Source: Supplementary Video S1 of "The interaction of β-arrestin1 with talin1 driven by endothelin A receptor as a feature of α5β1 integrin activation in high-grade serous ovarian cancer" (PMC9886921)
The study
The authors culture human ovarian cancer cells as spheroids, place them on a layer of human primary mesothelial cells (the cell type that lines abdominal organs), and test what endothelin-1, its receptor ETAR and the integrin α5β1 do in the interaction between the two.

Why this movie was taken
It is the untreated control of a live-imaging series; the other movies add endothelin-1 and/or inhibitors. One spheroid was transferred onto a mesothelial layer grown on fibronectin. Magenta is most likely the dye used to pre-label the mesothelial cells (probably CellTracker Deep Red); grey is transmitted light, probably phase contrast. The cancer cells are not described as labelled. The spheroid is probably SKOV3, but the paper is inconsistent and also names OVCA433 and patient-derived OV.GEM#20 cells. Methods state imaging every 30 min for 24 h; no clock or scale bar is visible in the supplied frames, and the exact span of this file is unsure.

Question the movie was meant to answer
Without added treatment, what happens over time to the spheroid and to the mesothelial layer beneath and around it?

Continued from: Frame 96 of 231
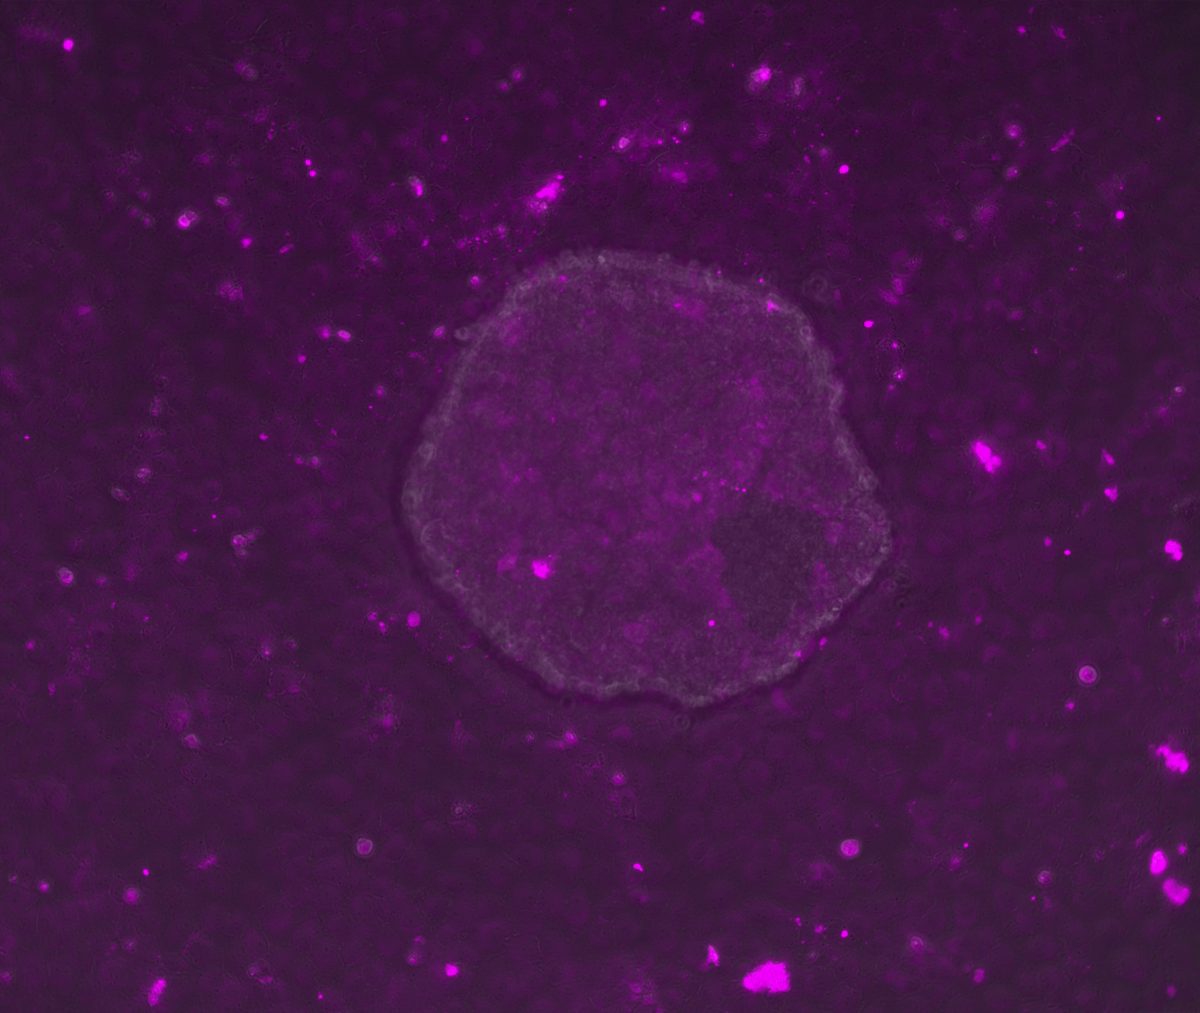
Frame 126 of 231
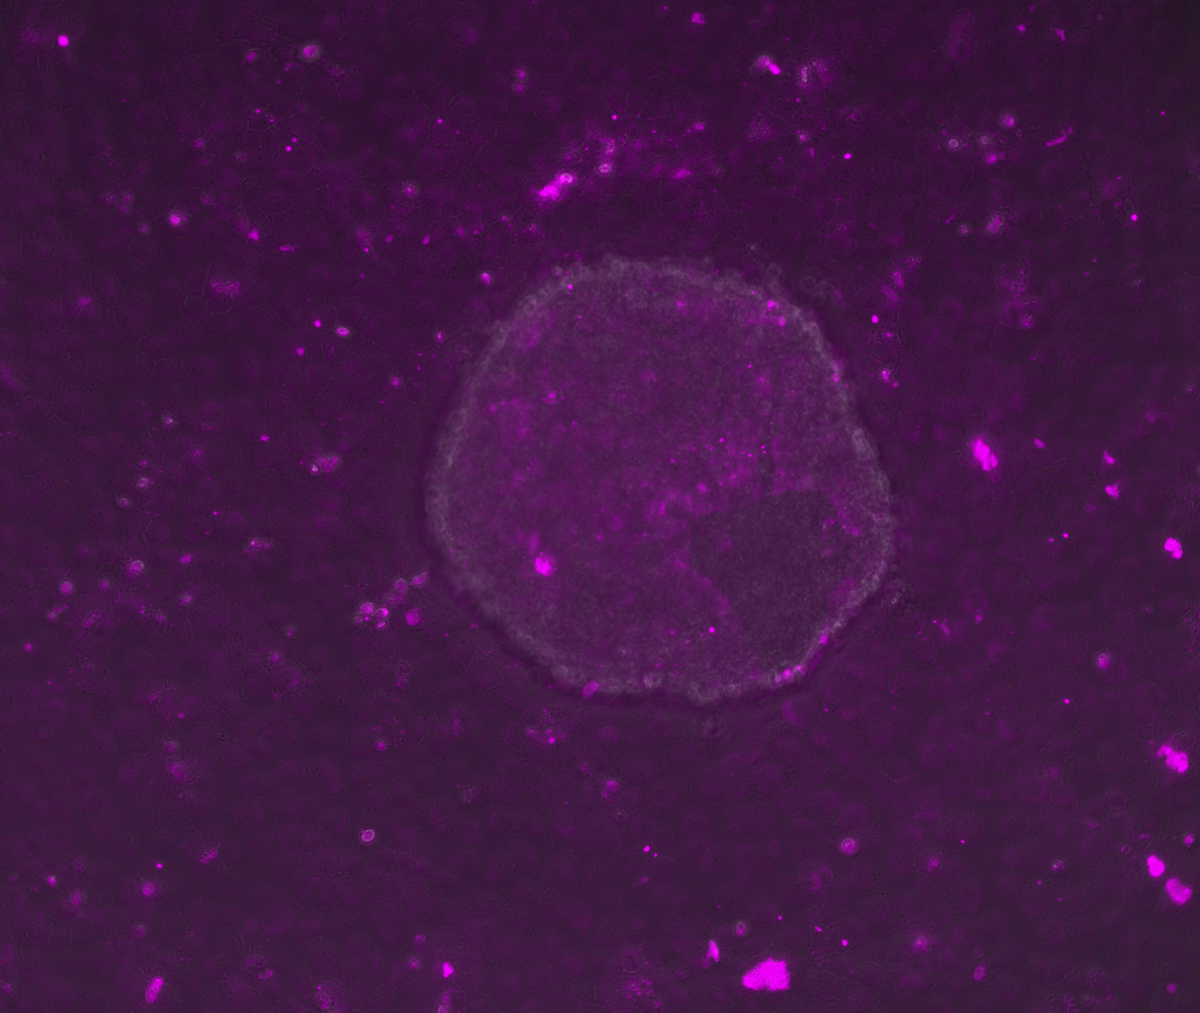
The spheroid contracts while the hole in the mesothelium beneath it grows fastest, so clearance here does not depend on outward spreading. One flank draws inward by about 5% of the spheroid's width, the upper right bend fills out and the lower notch shallows, while the rim beside the gap barely moves. Actomyosin tension and cell–cell adhesion probably dominate, with the side over the gap perhaps better anchored. Mesothelial cells and two dye-bright spots under the moving flank stay almost in place, so that edge is sliding over the sheet rather than dragging it along.

The gap enlarges by about half, to a tenth of the footprint. Mesothelial cells bordering it shift outward on nearly all sides, most toward the lower rim, by roughly a third of a cell width, whereas cells a few rows away hardly move. This is what local retraction or displacement would look like. A narrow cleft also runs from the gap's edge between the cells above it, as if contacts there are parting.

Just outside the receding rim, small refractile bodies gather into a cluster. They carry the dye, so they are probably mesothelial cells rounding up, although shed cancer cells that picked up dye are possible.

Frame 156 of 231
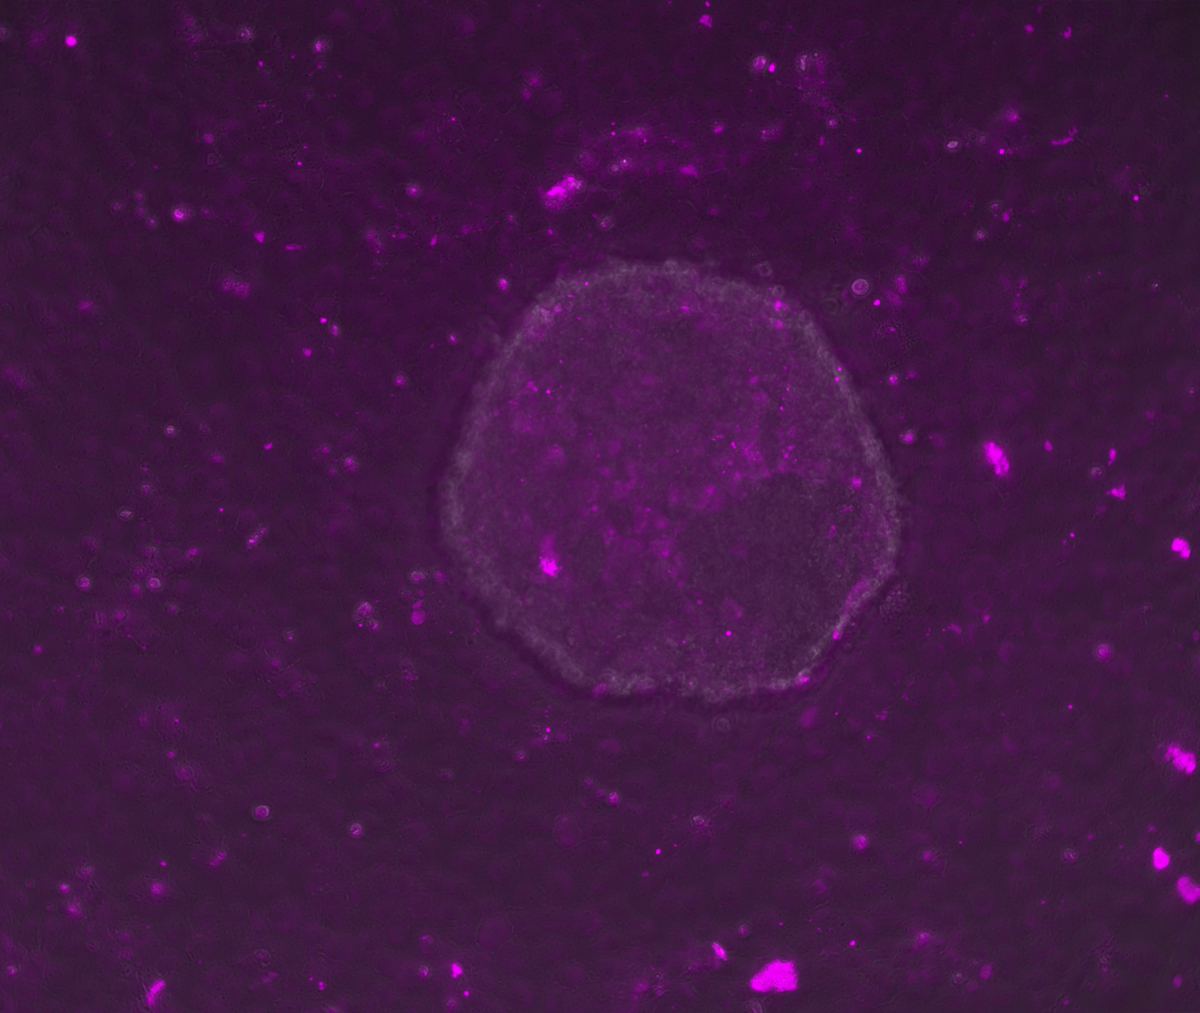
The mesothelium begins to fail at new places beneath the spheroid just as the first hole slows. That hole gains about a fifth, nearly all in the first hour, then holds steady at roughly an eighth of the footprint. Late in the interval a second gap opens abruptly between cells beside the dye-bright body on the other side of the footprint and is about one cell wide by the end. Near the upper rim, a slit between two cells widens into a third, similarly small gap. Separate openings between living neighbours fit contacts parting under tension, probably from cancer-cell traction, though single cells dying and dropping out could start them.

The spheroid's own contraction has nearly stalled, with the moving flank advancing only about 1% of its width. Dye-rich mesothelial cells lie stretched along the first hole's outer edge, beneath the lower right rim, and keep it enclosed. No cancer cells spread outward.

The refractile cluster beside the receded rim thins out, so some of its bodies were probably loosely attached. A smooth, dye-bearing sphere appears abruptly near the upper right rim late in the interval, and is more likely a rounded or settled mesothelial cell than an emigrant from the spheroid.

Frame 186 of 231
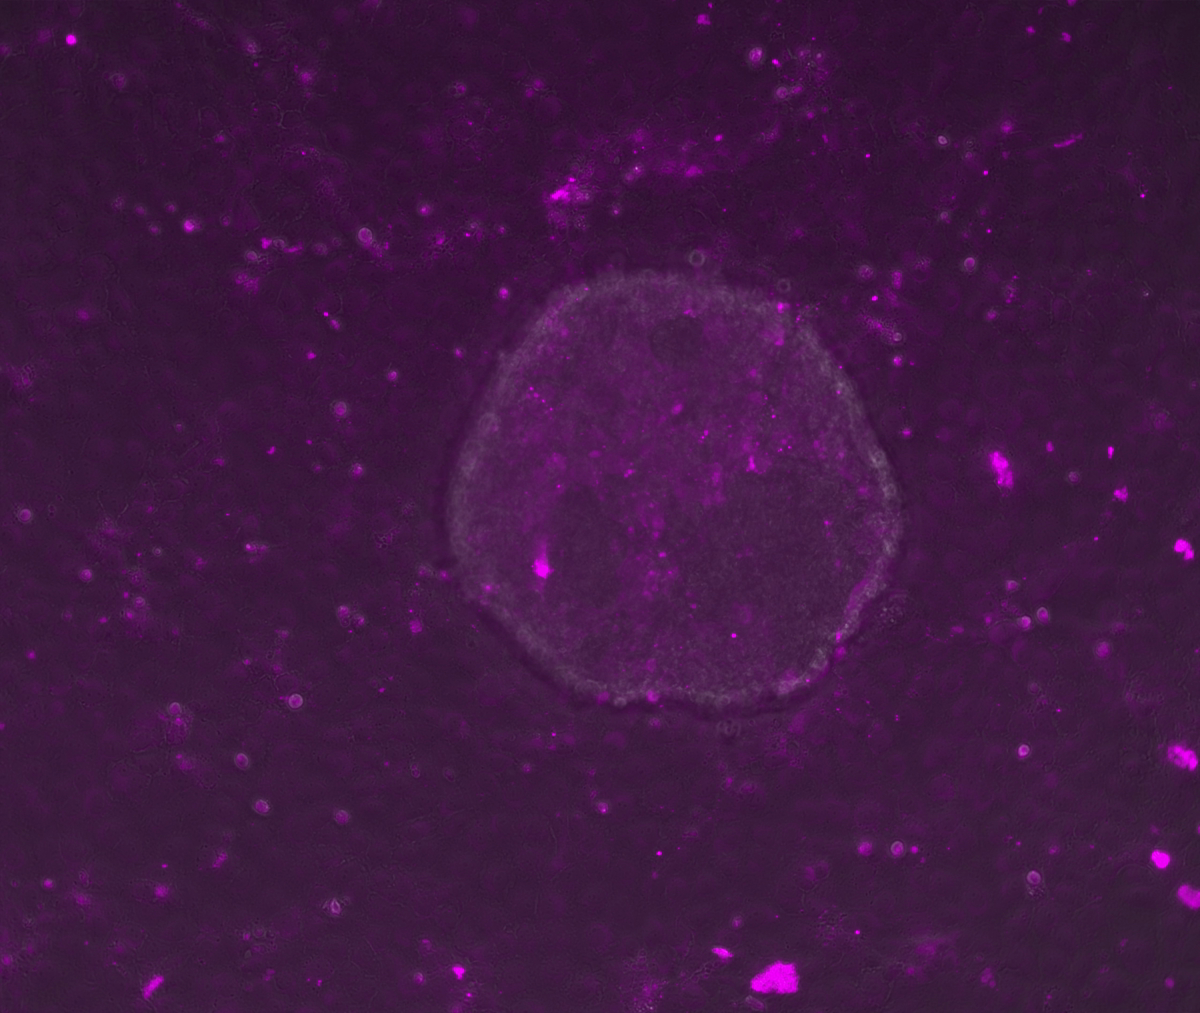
The mesothelium is now losing ground beneath the spheroid mainly at its newer openings. The gap beside the dye-bright body grows about fivefold in three hours, the one near the upper rim about threefold, and a further small one opens beyond the lower end of the former, while the oldest hole stays about the same size. A band of dye-rich cells and granules is left between the two largest gaps. Separate openings divided by remaining cells fit local loss of cell contacts and retraction toward surviving attachments, probably under cancer-cell traction. They stay sharply edged, which argues against dye loss or spheroid thickness, and none reaches the rim.

The spheroid contracts a little further, mainly at its top and left, while its right rim stays nearly fixed; no cancer cells spread outward.

Across the surrounding layer, more round refractile bodies appear, suggesting continued detachment or death. The smooth sphere near the upper right rim turns grainy within half an hour and stays at the same place, which fits a dying mesothelial cell blebbing in position.

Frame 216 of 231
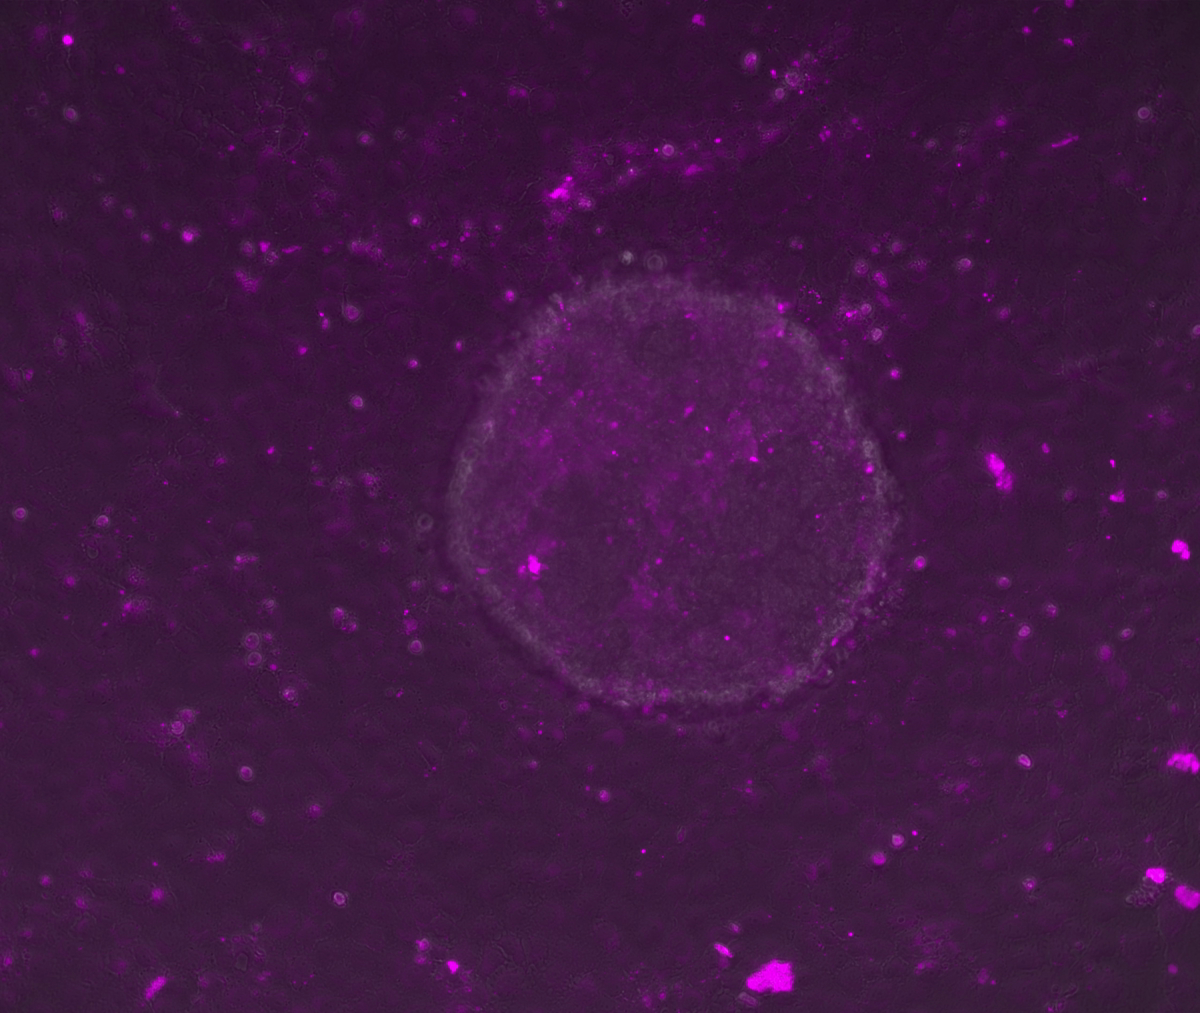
The mesothelium between the two largest gaps is breaking down, so the separate openings are beginning to join. The newer gap widens by about half, and the dye-rich band beside it becomes thinner and more broken, ending as islands of cells joined by strands. Dye-bearing granules scatter across the oldest hole, whose clear area slips by about a tenth. Remaining mesothelial cells are probably retracting and fragmenting, and their debris may lie in the hole or be taken up by the cancer cells above it. The gap edges stay distinct, so a focus change explains little of this.

The spheroid rounds slightly further, with its lower right corner smoothing, so cohesion and cortical tension still outweigh spreading. Its upper left and lower right rims become rougher, and the dye-rich strip on the lower right breaks into granules beside small bodies. This probably reflects mesothelial breakdown or rim-cell blebbing; no migrating front forms.

A dye-bearing round cell appears just off the right rim and stays put, probably a detached mesothelial cell. Farther out, below and to the right, the smooth sphere seen since the early hours has lost its refractile rim, and a newer refractile cell beside it becomes narrower and angular, consistent with shrinkage during death.

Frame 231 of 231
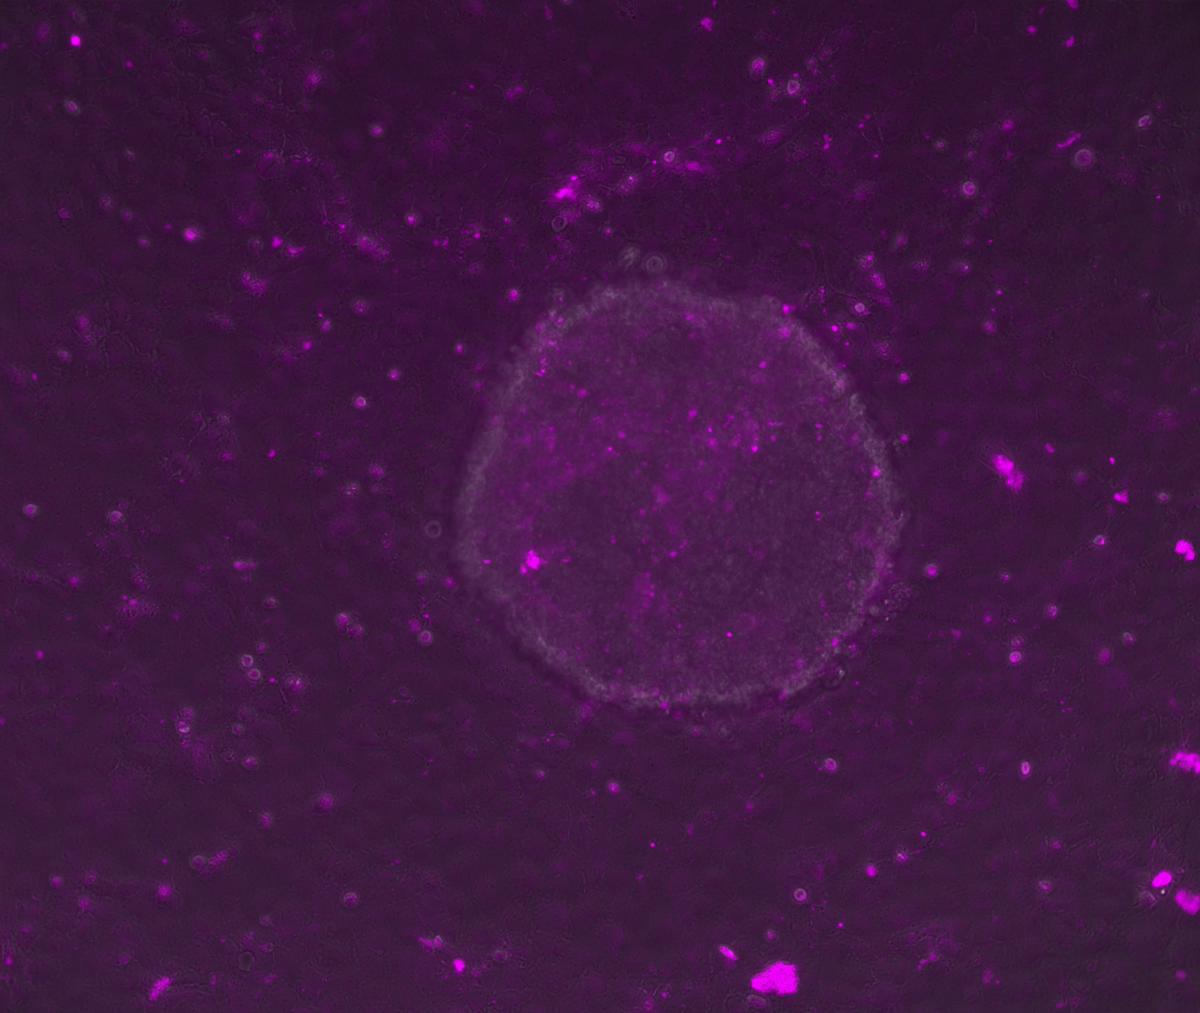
The spheroid ends the recording still under tension, while the mesothelium beneath it remains broken open. Its top and left flank draw in slightly and its upper right and lower left margins flatten, so it becomes a little more angular. Rim tension is probably uneven, with some stretches better anchored.

Beneath the lower half, the two largest gaps are now separated only by broken remnants of the central band, while mesothelial cells, patches and granules persist across the upper half around the small third gap. The gaps hardly grow in these last ninety minutes; the change is in the tissue between them. Together they take up nearly a fifth of the footprint, still enclosed by mesothelium on all sides.

Outside, a smooth refractile cell appears abruptly well beyond the upper right rim and persists, probably rounded or settled from the medium.

Without added treatment, the spheroid has stayed cohesive and contracted, with partial clearance beneath it but no visible outward invasion. The movie alone cannot show whether endogenous endothelin-1 or α5β1 drives this.

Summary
Ovarian cancer cells in a spheroid grip one another, the matrix and the mesothelium. In other work, α5β1 is a main receptor holding SKOV3 cells to mesothelial cells (PMC10804625), and spheroid invasion depends on contractility, integrins and cadherins (PMC8672058). Here the spheroid stays cohesive and shrinks while the mesothelium opens beneath it. Each picture is held for five file frames, so at the stated 30-min interval the file covers about 23 h.

A sharp, dye-free gap about two mesothelial cells wide is already present under the pointed flank in frame 1. It grows, partly narrows, then grows again from frame 51 (5 h), reaching about 6% of the footprint by frame 96 (9.5 h) and 12% by 156 (15.5 h), with almost no gain after frame 136. From frames 96 to 126 the bordering mesothelial cells shift outward while the opposite flank of the spheroid draws in. A second gap opens at about frame 151 and a third, a slit before then, widens by 156. The two largest nearly join by frame 231, when gaps take up nearly a fifth of the footprint. By then the spheroid is about a tenth narrower and an eighth smaller in area, and no cancer cells have visibly migrated out. In the surrounding mesothelium, round refractile bodies accumulate and diffuse dye fades, consistent with scattered detachment or death plus dye loss or bleaching.

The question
The movie answers it for this one spheroid. The untreated spheroid remains cohesive, contracts and does not spread outward (frames 1, 96, 156 and 231). The mesothelium is partly cleared beneath it: the gaps have sharp edges against individually visible cells, and until frame 156 no comparably large empty patch appears away from the spheroid. By the end some dimmer patches appear there too, so general loss of mesothelial cells may contribute. Clearance relative to the starting spheroid area is about a sixth. All gaps stay enclosed, with no cleared ring at the rim. In the companion movie with added endothelin-1, cells fan out from one flank by mid-movie, which no part of this rim does, but that is one spheroid against another. This control cannot show whether endogenous endothelin-1, ETAR or α5β1 drives the changes, whether traction or cell death opens the gaps, or whether cancer cells occupy them.

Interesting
1. The first gap grows fastest while the spheroid contracts fastest (frames 96 to 136), and both then slow. A shared contractile pull could drive them. The coincidence is clear; the link is a moderate-confidence guess, because the first gap predates the contraction and later gaps open after it has slowed. Traction-force microscopy with labelled α5β1 and confocal sections could test it, with α5β1 or myosin blockade as the perturbation.

2. Dye-rich granules increase inside the footprint as the gaps develop, and some lie within the gaps. They may be mesothelial fragments, possibly engulfed by cancer cells. Confidence is high for their presence and low for uptake. Differently labelled cancer cells, a membrane marker and confocal z-stacks would place the dye inside or outside them.

3. A band of granular dye beyond the upper rim forms a streak by frame 96, an arc by 156, and persists at 231. Mesothelial cells could be aligning or breaking up along tension transmitted through the layer or matrix. Confidence is low, since uneven seeding could produce it. Labelled fibronectin, actin and a death reporter, compared with spheroid-free layers and across replicates, would separate these possibilities.

